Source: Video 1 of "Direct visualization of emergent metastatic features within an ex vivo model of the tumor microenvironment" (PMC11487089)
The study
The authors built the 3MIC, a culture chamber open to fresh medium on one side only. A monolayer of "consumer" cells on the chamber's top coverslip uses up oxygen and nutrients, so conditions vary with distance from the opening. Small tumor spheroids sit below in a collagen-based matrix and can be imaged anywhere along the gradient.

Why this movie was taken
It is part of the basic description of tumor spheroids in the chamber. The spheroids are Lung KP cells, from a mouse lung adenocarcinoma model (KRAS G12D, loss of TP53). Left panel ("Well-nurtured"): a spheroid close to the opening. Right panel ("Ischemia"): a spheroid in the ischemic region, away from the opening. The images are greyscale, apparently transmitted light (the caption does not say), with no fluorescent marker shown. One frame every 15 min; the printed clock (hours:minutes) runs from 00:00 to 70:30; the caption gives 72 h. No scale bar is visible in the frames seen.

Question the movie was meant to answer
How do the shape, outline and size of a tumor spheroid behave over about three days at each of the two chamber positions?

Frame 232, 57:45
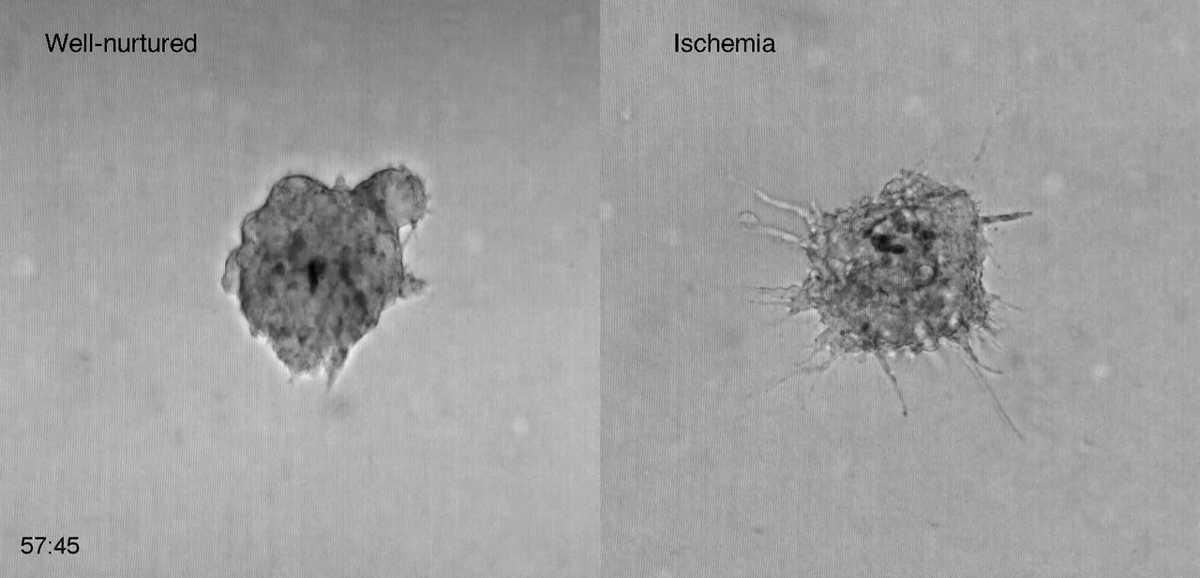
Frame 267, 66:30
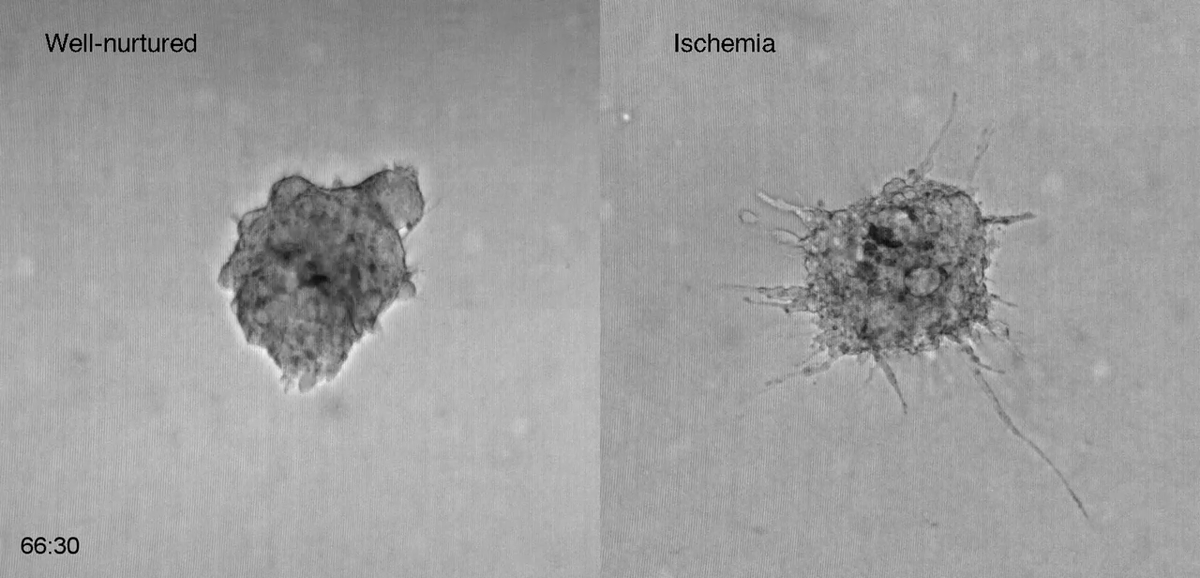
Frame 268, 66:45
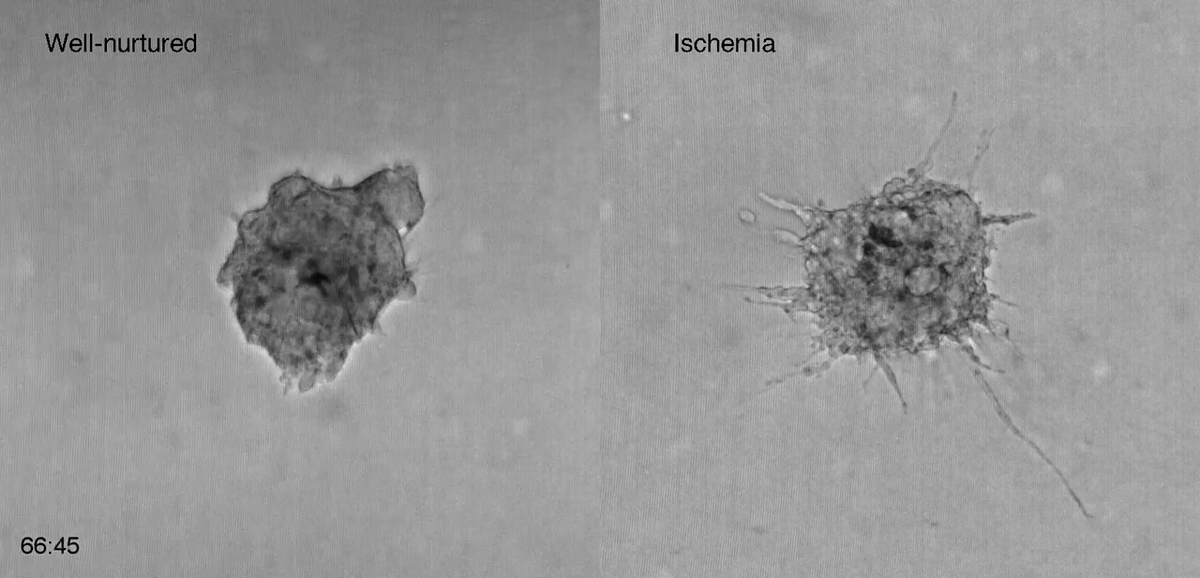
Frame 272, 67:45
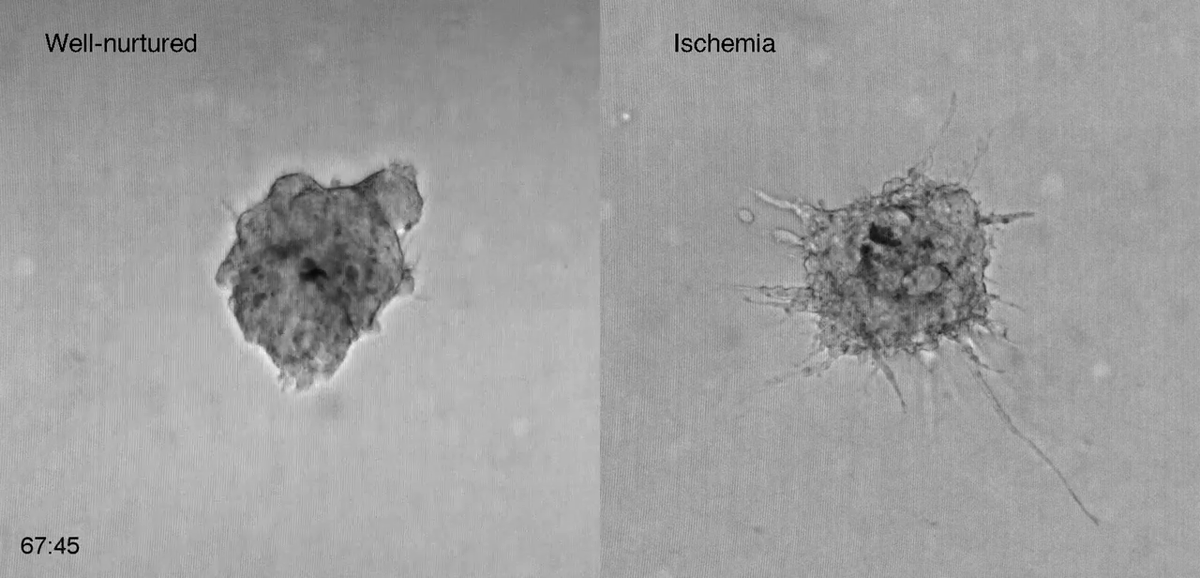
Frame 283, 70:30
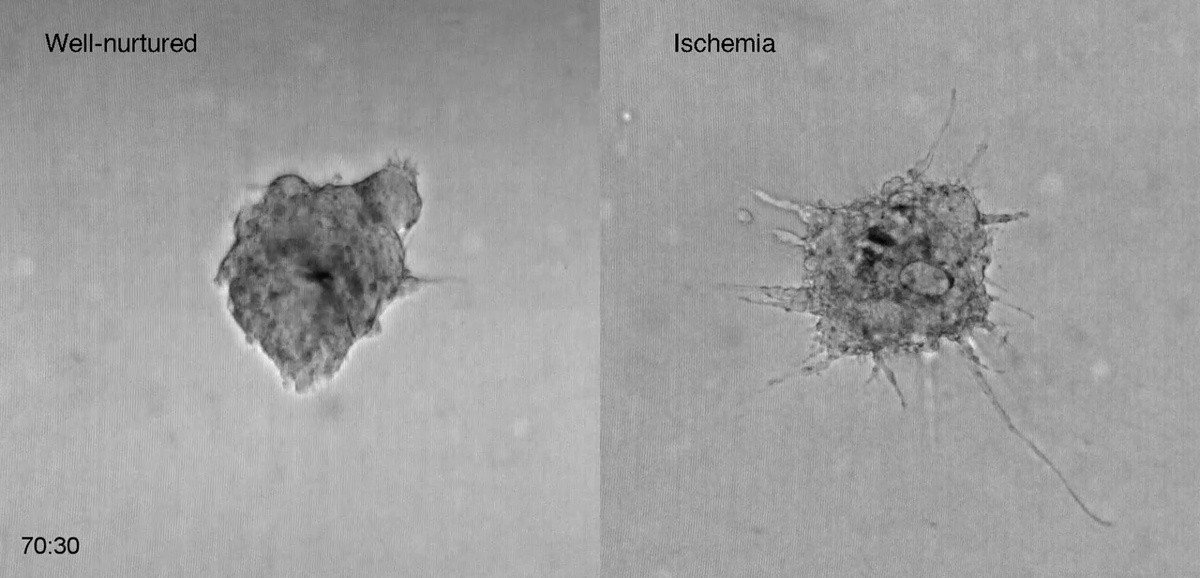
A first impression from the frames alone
A hair-thin process grows in bursts to about a tumor diameter with no obvious cell body following. Seen: the process reaches about three-fifths of a tumor diameter by 51:00, draws back slightly, advances in a burst near 61:15-63:15, then creeps while its tip bends. It stays attached and slender. Known: mesenchymal cells usually bring the body forward after protrusion. Inference: extension is uncoupled from translocation, more like a neurite, a long microtubule-supported probe or a tube between cells. It might sense the matrix or nutrients, or be a cell whose nucleus is held in the tumor by adhesion.

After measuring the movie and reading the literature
Tumor cell arm grows while its body lags
One tumor cell process in an oxygen- and nutrient-starved clump pauses, draws back and then surges to about the width of the clump with no rounded cell body seen entering it; whether the body would have followed later is untested, and similar long arms are already described for tumor spheroids.

What could not be tested comes first. The nucleus of this cell is never seen, nothing marks actin or microtubules, and the movie stops about eight hours after the surge. Cause and fate are therefore open, and the measurement rests on one process in one spheroid.

What is seen is clear. A process at the lower right of the ischemic spheroid, visible from about 45 h, reaches 0.56 of a body diameter at 51:15, draws back, and nearly stalls for about nine hours. It surges at about 29 px/h between 61:15 and 63:15, slows to 9 and then 3 px/h, and ends at about one body diameter. The front runs progressively over an empty track and a displaced control path shows nothing comparable, so this is growth, although contrast reversal shows that the process also changes height. Its inner half is not hair-thin: it has two edges, a small swelling where the tip had paused, and briefly a side branch. In the same movie, cells leaving at the upper left have plain bodies, so a rounded body would have been noticed; a flat one might not.

Is extension separated from movement of the body? For hours, yes; for good, unknown. Of 8 long processes counted by eye in V1, V4 and V7, 2 have a body part-way along. The other 6 count against a simple 'body follows' account. V4's upper process stays long for about 24 h with only a bead or small spindle near its tip, and in V7's well-nurtured panel a body barely moves while its arm lengthens. V2 shows nuclei filing outward, but not their processes, and the lead nucleus's narrowing is uneven. Long arms in V7's well-nurtured spheroid mean they are not confined to ischemia, with the caveat that macrophages are present.

I favour the leading arm of an invading cell whose body lags, and follows late if at all (about 60%), over a lasting probe (20%), a flat body already inside (17%) or focus (3%).

The paper reports protrusive ischemic spheroids and, in Fig 6C and Video 7, tumor protrusions reaching toward macrophages; in the passages and figures I read no process is followed against its nucleus. PMC10605924 already describes slender, retracting, sometimes forked arms up to 100 um long with nuclei held behind. What is left is a new setting and one stop-and-surge trace. Interest is low unless nuclear labelling shows arms lasting days without the body following, more often far from the opening.

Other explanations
1. Lasting or exploratory probe that need not move its body (neurite-like arm, microtube, cytoneme or tube between cells): about 20%. For: the 6 of 8 count, V4's process lasting about 24 h, V7's stationary body. Against: no second cell is seen joined to it in V1 and no actin or tubulin label; 2 of 8 do carry bodies. 2. The body is already in the process as a flat spindle (the two-edged swelling): about 17%. For: two edges; flat spindle in V7. Against: the swelling stays near the old tip while the arm grows, and is narrower in proportion (about 0.03 of body diameter) than V2's narrowed lead nucleus (8 px against 145 px, about 0.055). That comparison is weak: scales and labels differ, and V2's minor axis does not fall steadily (11.3, 12.3, 9.4, 9.2, 11.5, 7.8, 8.0 px at frames 122-141). 3. Collagen fibre or existing process coming into focus: about 3%. For: parts turn from bright to dark (frames 198-230), so height relative to focus changes. Against: progressive front, earlier retraction, side branch.

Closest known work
Nearest: PMC10605924 (opened, passages): cancer spheroids in collagen extend processes ~2-4 um wide and 30-100 um long while nuclei and bodies are still inside the basement membrane; they extend and retract at about 25 +/- 15 um/h, may bifurcate, need actin and microtubules, and later pull the body through with an elongated nucleus. Same: slenderness, extension and retraction, side branch, body lagging. Differs: breast and oral cancer cells, engineered basement membrane, no ischemic gradient. What is left as new: only the setting (Lung KP cells in this chamber over three days) and one stop-and-surge trace; V1 has no scale bar, so micrometres cannot be compared. PMC5893312 (opened, passages): single HT1080 cells make branched microtubule-core protrusions in 3D collagen. PMC5190014 (opened, passages): hypoxia raises tunnelling-nanotube number; those tubes connect cells, which is not shown here. Abstracts only, not opened: PMC4741718, PMC6244288, PMC7226329.

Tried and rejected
Drift or a spliced frame as cause of the burst: rejected. Focus as cause of the advance: rejected, though height changes are real. V4 tip kymograph as a test for bursts: undecided, front position depended on threshold and brightness steps. First V1 kymograph without background subtraction: too contaminated by static texture to read the early tip. Tip seeking a target: one bend beside a faint feature cannot separate contact from chance. My earlier claim that the other movies show the body simply following later was too strong and is narrowed here: 2 of 8 long processes have a body part-way, and none was followed from start to finish. Not run, calls spent: blinded counting and nucleus-to-tip tracking in V7.

